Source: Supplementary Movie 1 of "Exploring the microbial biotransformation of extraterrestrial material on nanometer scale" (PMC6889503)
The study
The authors culture Metallosphaera sedula (strain DSM 5348), a coccoid, metal-oxidising archaeon that lives in hot acid, on the stony meteorite Northwest Africa 1172, and study the cells, the medium and the mineral with microscopy and spectroscopy.

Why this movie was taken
It is part of the basic description of cells grown with ground, sterilised meteorite (10 g/L) as the sole energy source, at 73 °C and pH 2. A companion movie shows cells grown on chalcopyrite, a terrestrial copper ore. Cells were stained by a modified DAPI procedure (DAPI binds DNA) and recorded by epifluorescence (excitation 377/50 nm, emission 447/60 nm). There is a single greyscale panel, with brighter meaning more signal in the DAPI channel. Mineral particles may also be present in the sample; the frames carry no labels identifying them. Scale bar 10 µm. The frame interval, real duration and temperature during filming are not stated, and no clock is printed. Many frames of the file are repeats (about 247 of 582 are distinct).

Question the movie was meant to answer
Do the stained cells from the meteorite culture stay in place or change position over time, and if they change, in what way?

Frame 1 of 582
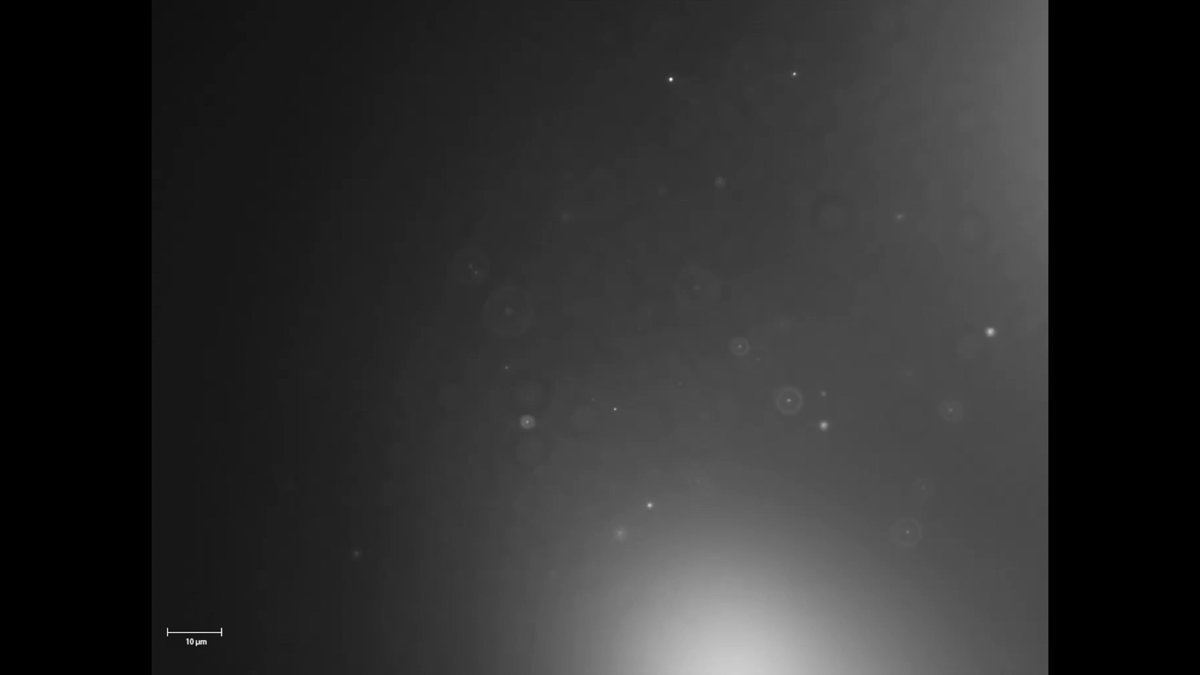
Metallosphaera sedula lives by stripping electrons from reduced metals. In this genus, membrane-bound oxidases are known to pass electrons from Fe(II) to oxygen, and the energy gained supports CO2 fixation. Here ground meteorite was the only energy source, so cells must draw on its metals, either by attaching to grains or by using ions that the hot acid and the Fe(III) they regenerate release. Each cell is a coccus about 1 µm wide, enclosed by a protein S-layer, with its DNA free in the cytoplasm, so DAPI should turn a whole cell into a compact spot.

The frame shows a sparse population of mostly single, separate spots around a micrometre across, as expected for stained cocci, though stain-binding or fluorescent mineral specks could look alike. Some are sharp while others are spread into rings by defocus, so they lie at different depths, probably suspended in liquid rather than all settled on one surface. The broad glow at the field's edge could be an out-of-focus grain or aggregate, or background light.

The movie asks whether cells stay put, jitter by Brownian motion, drift together with flow, or swim. Related Sulfolobales swim with rotating archaella, but DAPI would not show these, and one frame cannot reveal movement or viability.

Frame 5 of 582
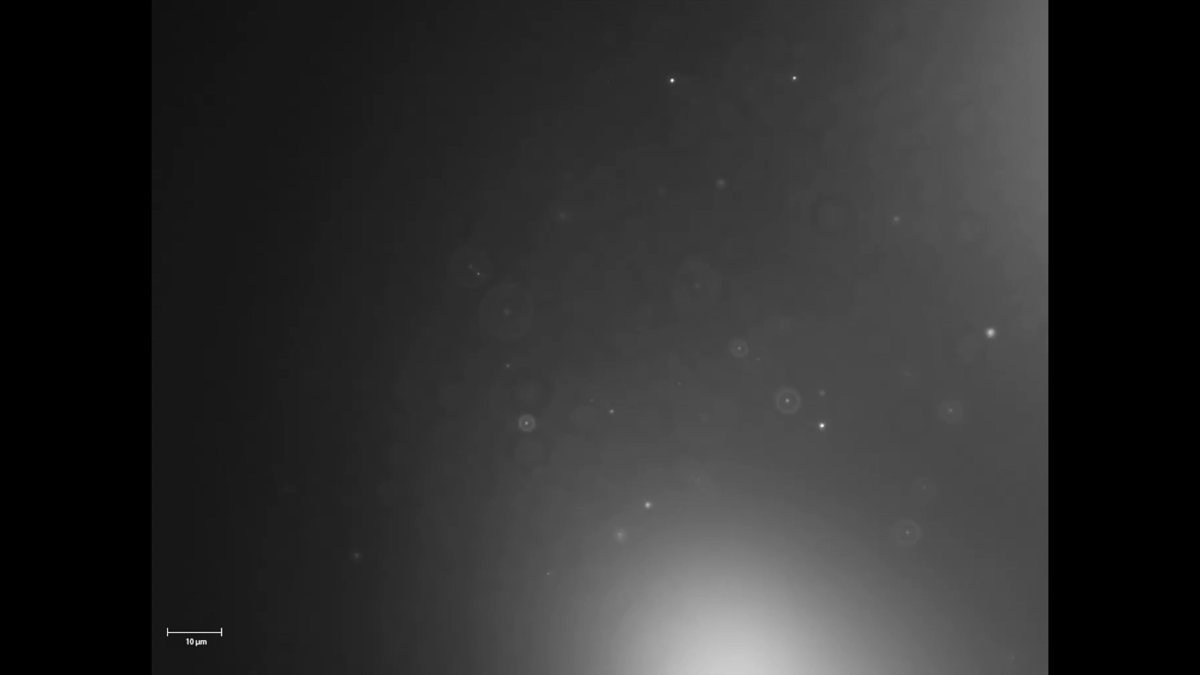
The spots are suspended and free to move, because they shift separately rather than staying fixed to a surface. Between the two distinct images here, most are displaced by a few tenths of a micrometre or less, while a few faint or small ones move nearly a micrometre. A slight common trend away from the glow at the right edge may be weak flow or stage drift, but neighbours differ in distance and direction, so drift alone cannot explain the pattern.

They also change depth: one bright spot sharpens while a small one blurs, and a tiny speck appears beside the main glow, probably by entering the focal plane. Collisions with water molecules could jostle micrometre-sized cocci this much within a fraction of a second, and would move smaller bodies, including mineral dust, further. Brownian motion is therefore the simplest reading, but a single step cannot exclude swimming, which should show as persistent directed paths. The broad glows stay put.

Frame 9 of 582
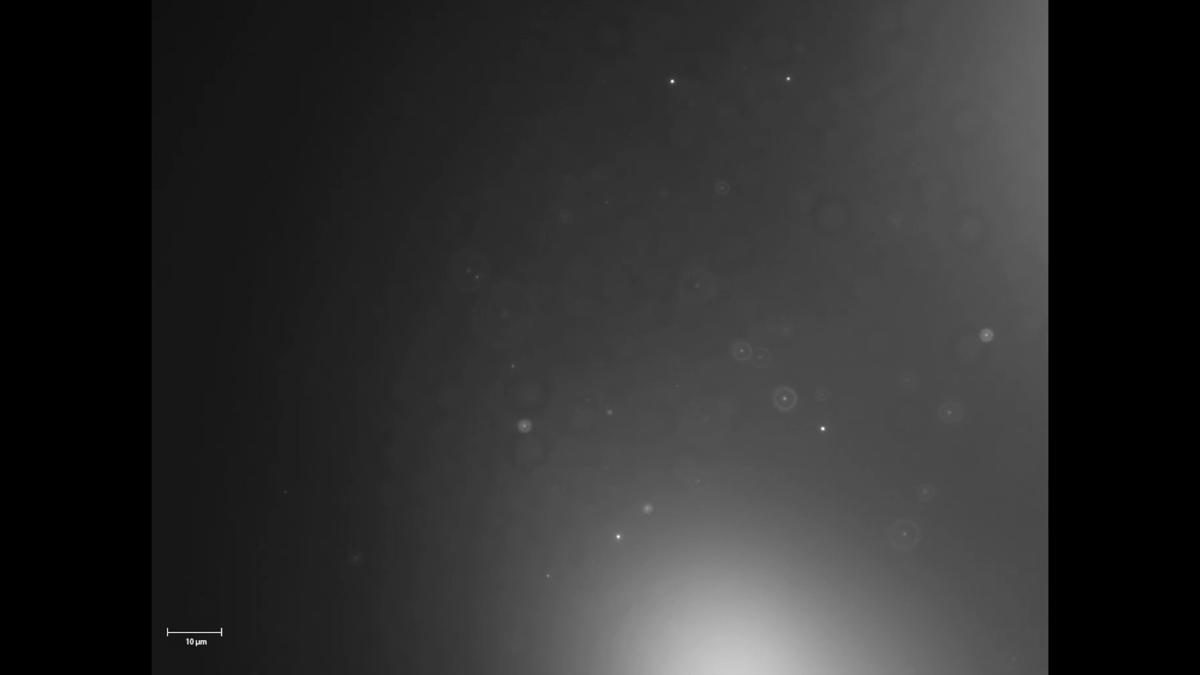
The suspended spots keep wandering independently in three dimensions, as expected if water molecules are buffeting micrometre-sized cocci. The clearest evidence is a pair of neighbours beside the lower glow: one gathers from a blur into a bright point while the other, about 7.5 µm away, spreads out. A focus shift could blur one spot and sharpen another, but it would not also move neighbours by different amounts sideways. The sharpening itself reflects depth, not more stained DNA.

Most spots shift by about 0.2–1 µm over two distinct steps, and some of the fainter ones partly reverse direction, which argues against steady swimming in those. One small bright spot far from the glow moves about 1.1 µm the same way in both steps, but chance alone can give two matching steps.

A weak shared trend of about 0.3 µm now points toward the lower glow rather than mainly away from the right edge, so slight flow or stage drift probably adds to the jitter. The glows are too diffuse to show such small drift, so their apparent stillness, noted earlier, cannot rule it out.

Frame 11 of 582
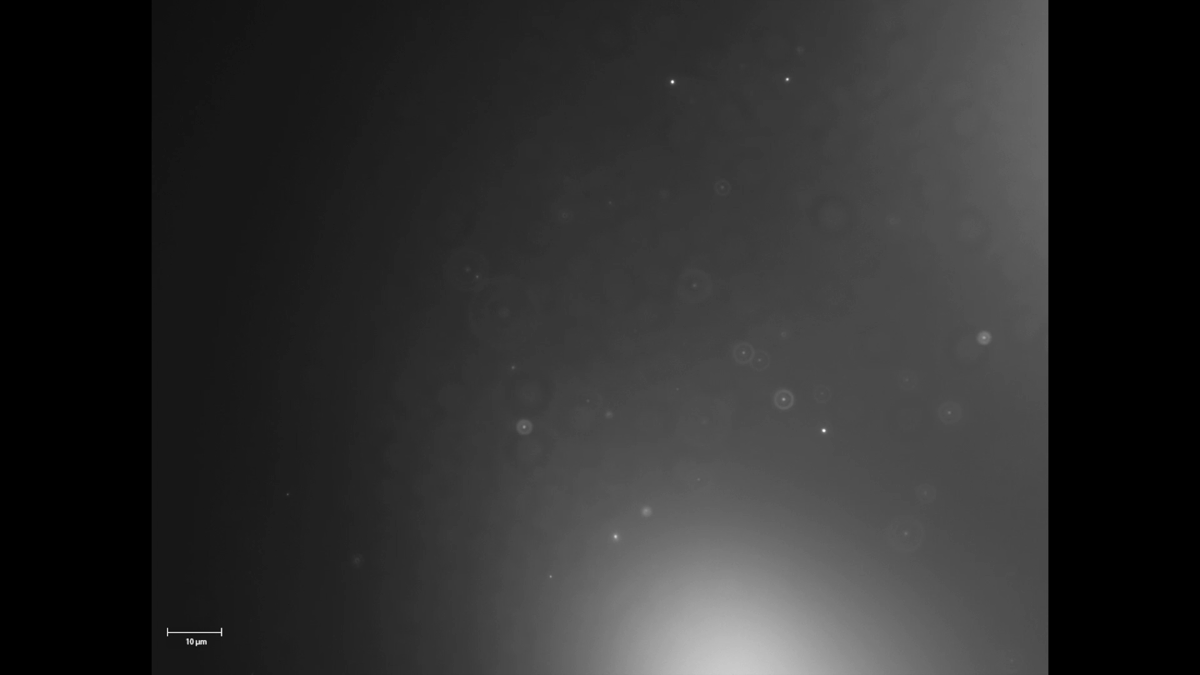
The cocci, or cell-sized specks, are still being jostled independently, and nothing in this step points to swimming. Only one new image separates these frames, and in it the spots move anywhere from almost nothing to about 0.9 µm. Both small bright spots far from the lower glow stay within roughly 0.2 µm, so the possible directed run noted earlier has nearly stopped, which favours chance Brownian steps there.

Beside the lower glow, the two close neighbours again move differently: one shifts about 0.5 µm sideways and loses some sharpness, while the other moves about 0.6 µm toward the lower edge. Their spacing stays near 7.5 µm. Averaged over the field, the bodies still share a small step of about 0.1 µm toward the lower edge, so slight flow or stage drift probably still adds to the jitter.

The bodies also keep changing depth separately. The ring around a bright coccus-sized spot tightens, while a fainter ring nearer the glow widens. A shared focus change could do both only if they lay on opposite sides of focus.

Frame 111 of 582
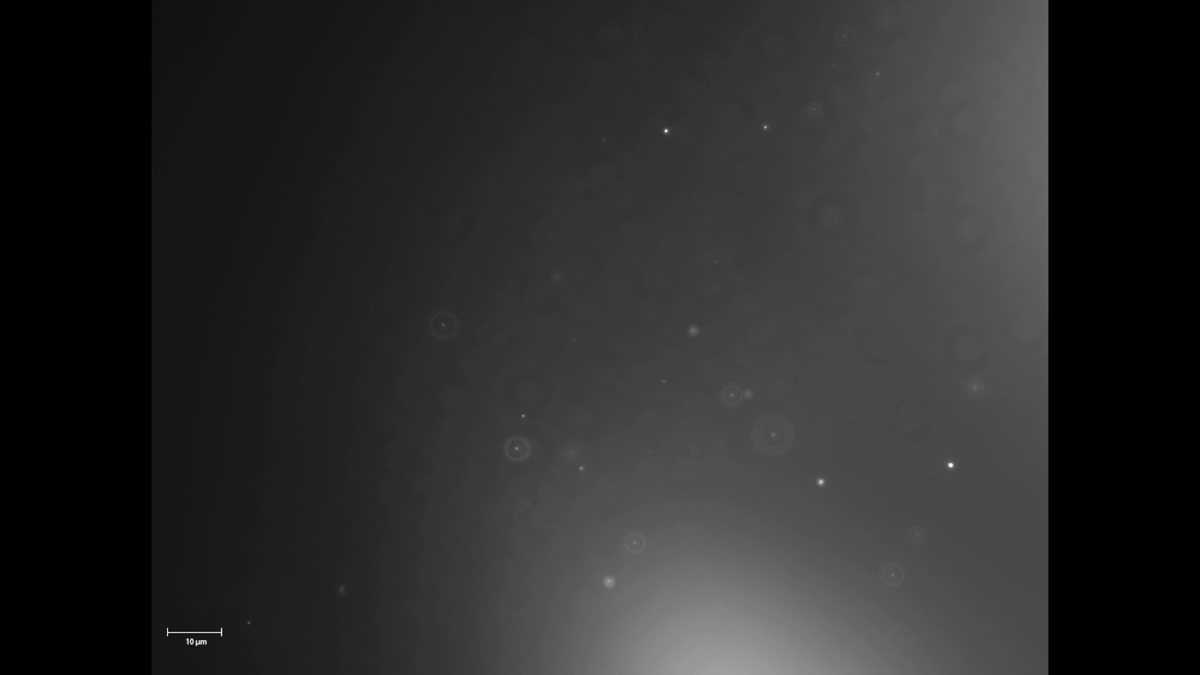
The cocci and cell-sized specks are now mainly being carried together, with Brownian motion scattering them within that drift. Most identifiable bodies have moved about 5–11 µm, on average 9 µm toward the lower edge and 2 µm to the left. The shift accumulates steadily through the interval, so the weak shared trend noted earlier was real and simply too small to stand out over one or two images. Flow in the liquid or stage drift fits this better than swimming, since cells steering themselves need not share a heading.

The bodies still diffuse separately. The upper bright pair has closed from about 21 to 18 µm, the pair near the lower glow has spread by about 1 µm, and one ringed spot to their upper left has moved less than 5 µm. Individual distances differ from the shared shift by about 2 µm, close to the scatter that the jitter of single steps should build up over some 45 images, so uneven flow is not needed to explain it. Neighbours also change depth differently, so they remain suspended.

The lower glow dims where it is without its outline travelling with the bodies, which suits bleaching of a strongly stained, out-of-focus source. No division or attachment is evident.

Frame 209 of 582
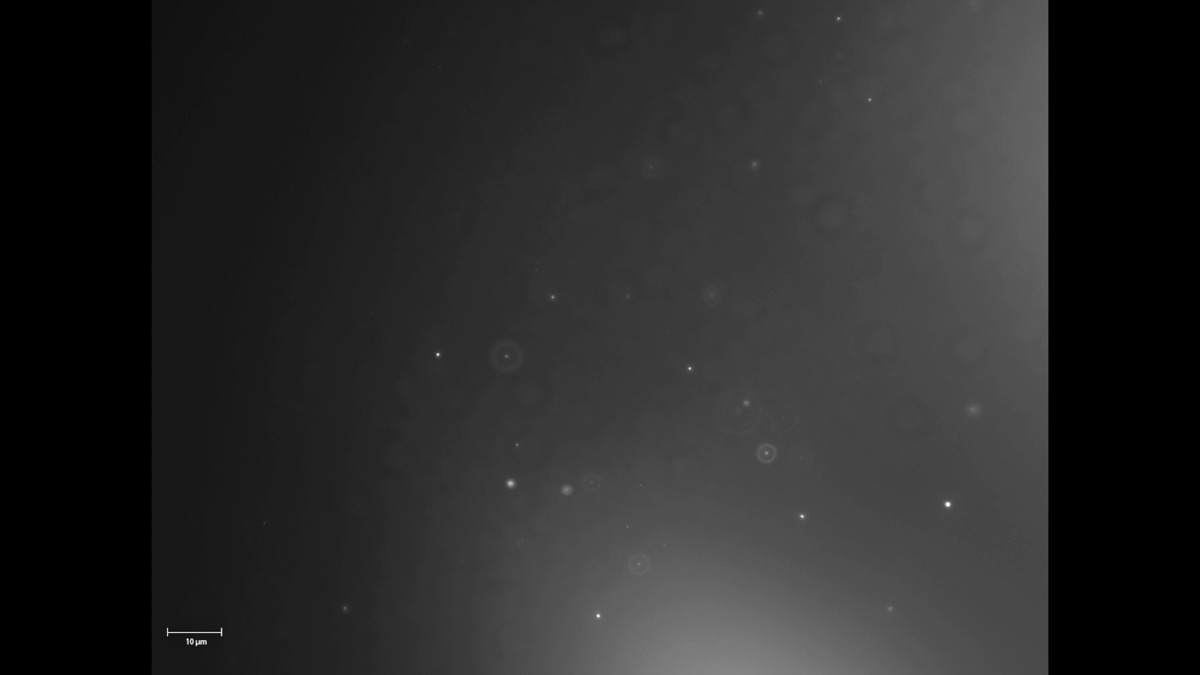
The suspended cocci, or cell-sized specks, are still carried mainly as a group, with diffusion spreading them within that drift. Most have moved about 3.5–7 µm toward the lower edge, roughly a third less than over the previous interval, so the drift has slowed. In the latest images a sudden sideways push is added: nearly the whole group shifts about 0.8 µm toward the right within three images. An abrupt push shared by bodies at different depths suits a nudge to the stage or a pulse of liquid, and does not suit swimming. The unequal distances are no larger than Brownian motion should produce over this many images.

Depth keeps changing body by body: left of the lower glow, one ringed spot gathers into a compact one while its neighbour, sharp moments earlier, blurs. A close pair above the glow closes from about 3 to under 1 µm, overlaps, and reopens to about 2 µm, while each member keeps a ring of different size. They therefore cross at different depths and are not a dividing cell.

The lower glow loses about a fifth of its light over this interval while the right one hardly changes. A lamp change would dim both, so local bleaching is likelier.

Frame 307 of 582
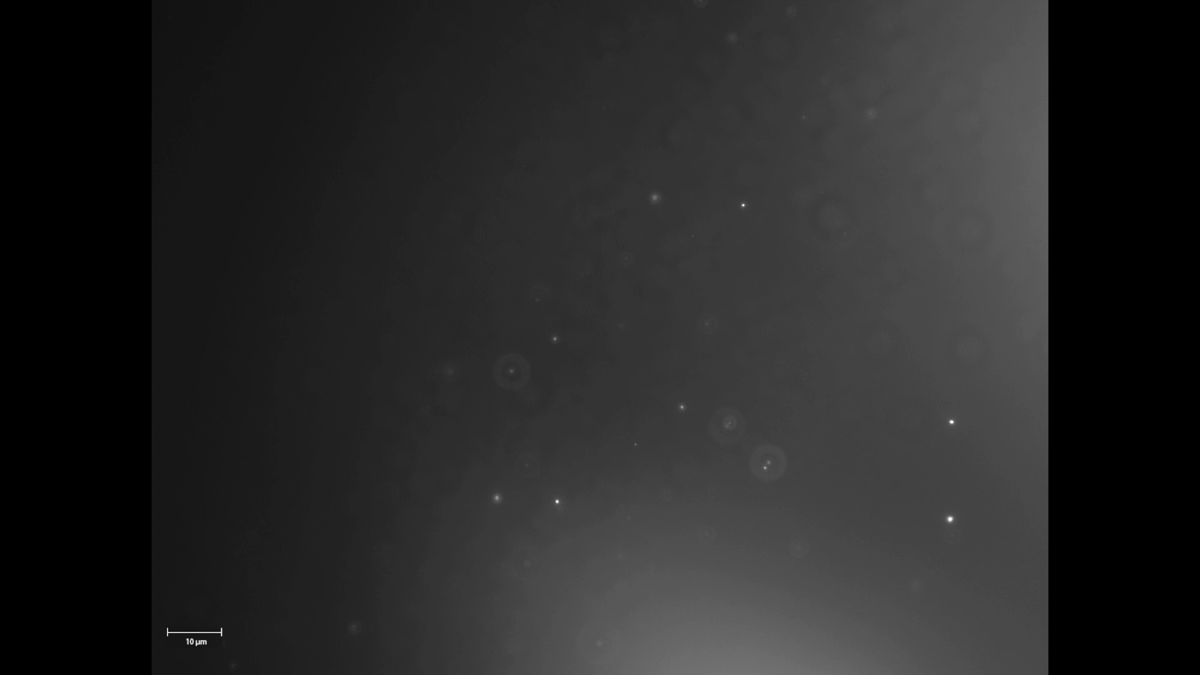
The suspended cocci, or cell-sized specks, finish the sideways push early in this interval, moving about 1 µm further toward the right together, and are then carried toward the lower edge again. That drift fades near the end as the group begins to turn leftward. A heading that changes for all bodies at once points to moving liquid or stage drift and does not require swimming.

Net travel ranges from under 2 to nearly 8 µm, averaging about 4.5 µm, with the widely ringed body left of centre and the pair near the lower glow at the low end. This spread matches what Brownian jitter alone should add over about 40 images, so slower layers of liquid need not be assumed.

Depth still changes individually: both members of the pair sharpen, then one blurs again.

Inside another ringed body, a second, blurred centre appears and then resolves, so that two points lie about 0.7 and finally 1.2 µm apart, on a line that tilts over the latest images. Two attached cells tumbling into view could do this, as could separate bodies passing at different depths. The separation fits touching cocci, but it does not show division.

The lower glow fades further while the right one changes less, so uniform illumination loss is not the whole explanation.

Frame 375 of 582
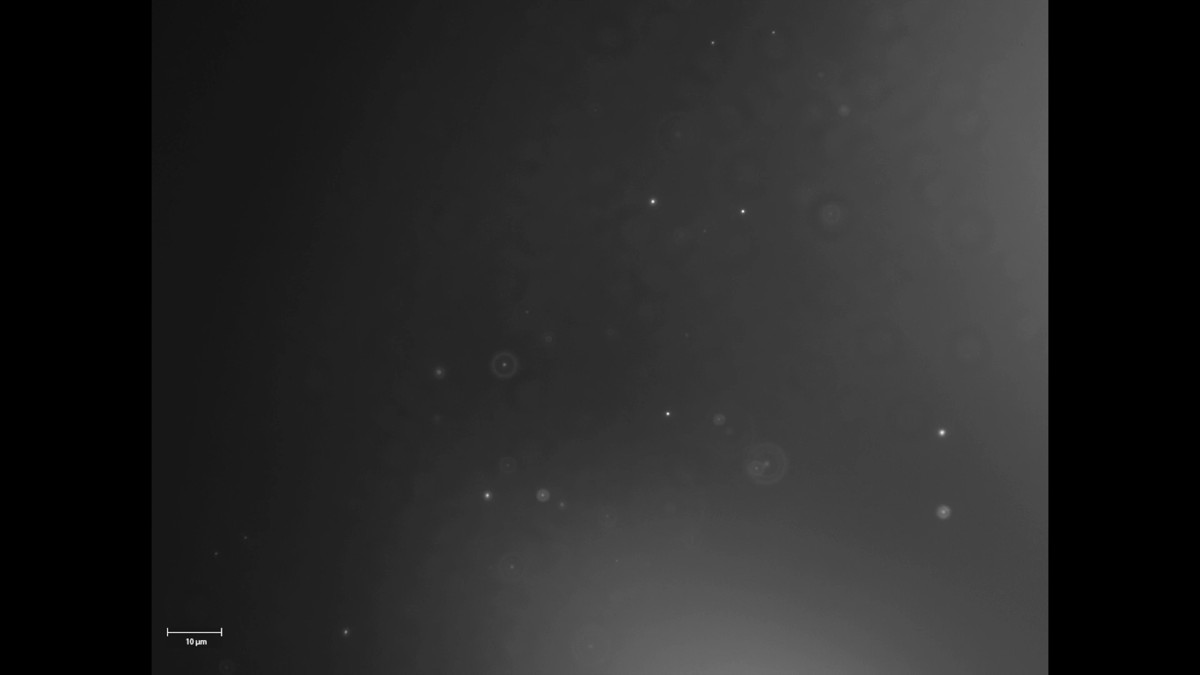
The cocci, or cell-sized specks, have stopped running toward the lower edge, and a slower shared drift of nearly 2 µm to the left remains under their Brownian motion. Most move about 1–4 µm. Per image, the shared motion is roughly half of what it was over the previous interval, and its heading has turned by about a right angle, as a changing flow or stage drift would. The bright pair near the right edge approach each other along opposite vertical paths, closing from about 18 to 15 µm, and the left ringed body also moves upward. Such scatter fits diffusion and shows no sustained swimming.

Depths keep diverging: beside the lower glow, one neighbour sharpens while the other spreads into a ring.

The suspected doublet opens gradually from about 1.2 to 2 µm with both points in view. It then blurs, and reappears about 2 µm apart, each centre in a ring of different size. The two therefore lie at different depths, which weakens the touching-cocci reading. Two nearby separate bodies now seem likelier, though their continued closeness still allows a loose link.

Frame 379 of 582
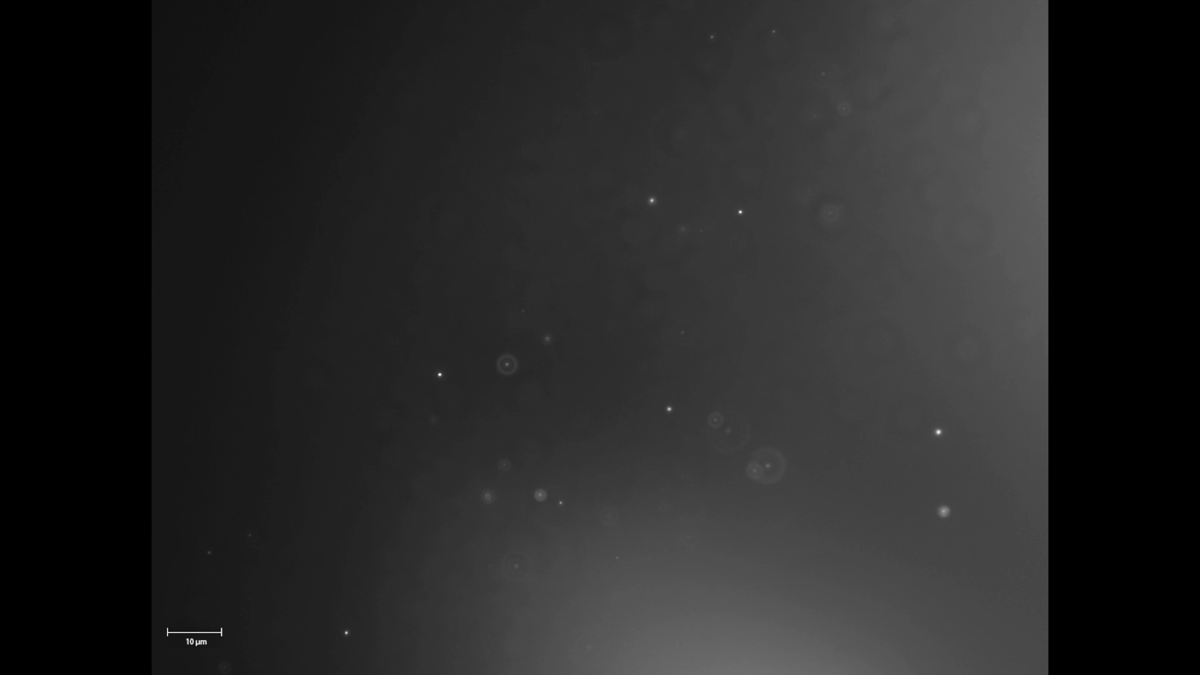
The cocci, or cell-sized specks, are moving mainly by diffusion over this short interval. Over two distinct steps most shift only about 0.2–1 µm, in unrelated directions. Averaged over the field they still move about 0.1 µm to the left, which is what the slow leftward drift of the last interval would give in two images, so that drift is probably hidden by the jitter and not gone. Two faint specks toward the lower left move apart from about 6 to 8 µm. They and other dim bodies tend to travel furthest, as expected if they are smaller, though defocus can also dim a cell.

Depth changes are opposed and independent: left of the lower glow, one sharp spot spreads into a blur while a spot above it gathers into a bright point and a small neighbour sharpens.

The suspected doublet widens from about 2.1 to 2.7 µm, with each centre keeping its own ring. That is too far for two touching 1 µm cocci, so separate bodies are now the better reading, although a loose tether cannot be excluded. No sustained swimming is evident.

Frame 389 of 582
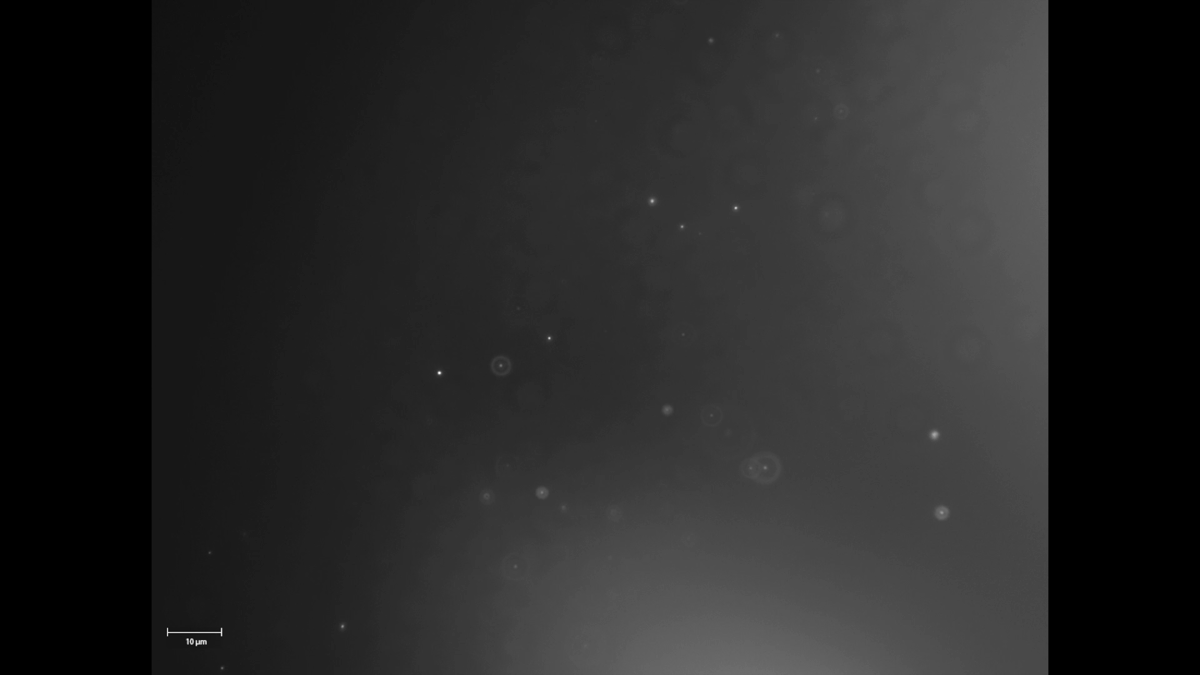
The cocci, or cell-sized specks, are still diffusing, now with a slow shared drift of about 0.3–0.4 µm to the left showing through once their steps are averaged. Individually most shift about 0.2–1.3 µm in differing directions. A bright body near the lower left travels about 1.4 µm, while others stay almost in place; a single displacement of that size does not show swimming.

The suspected doublet stops widening. Its centres remain about 2.7 µm apart while the line joining them levels out and the larger ring tightens. Two bodies free of each other can stay close by chance, but this persistence keeps a loose link possible.

Depth changes remain individual. The central coccus-sized spot blurs, sharpens and blurs again, while a fainter spot up and to its left does nearly the reverse. A shared focus wobble with the two on opposite sides of focus could look like this, but so could two bodies diffusing vertically on their own, and the field as a whole does not sharpen or blur in step.

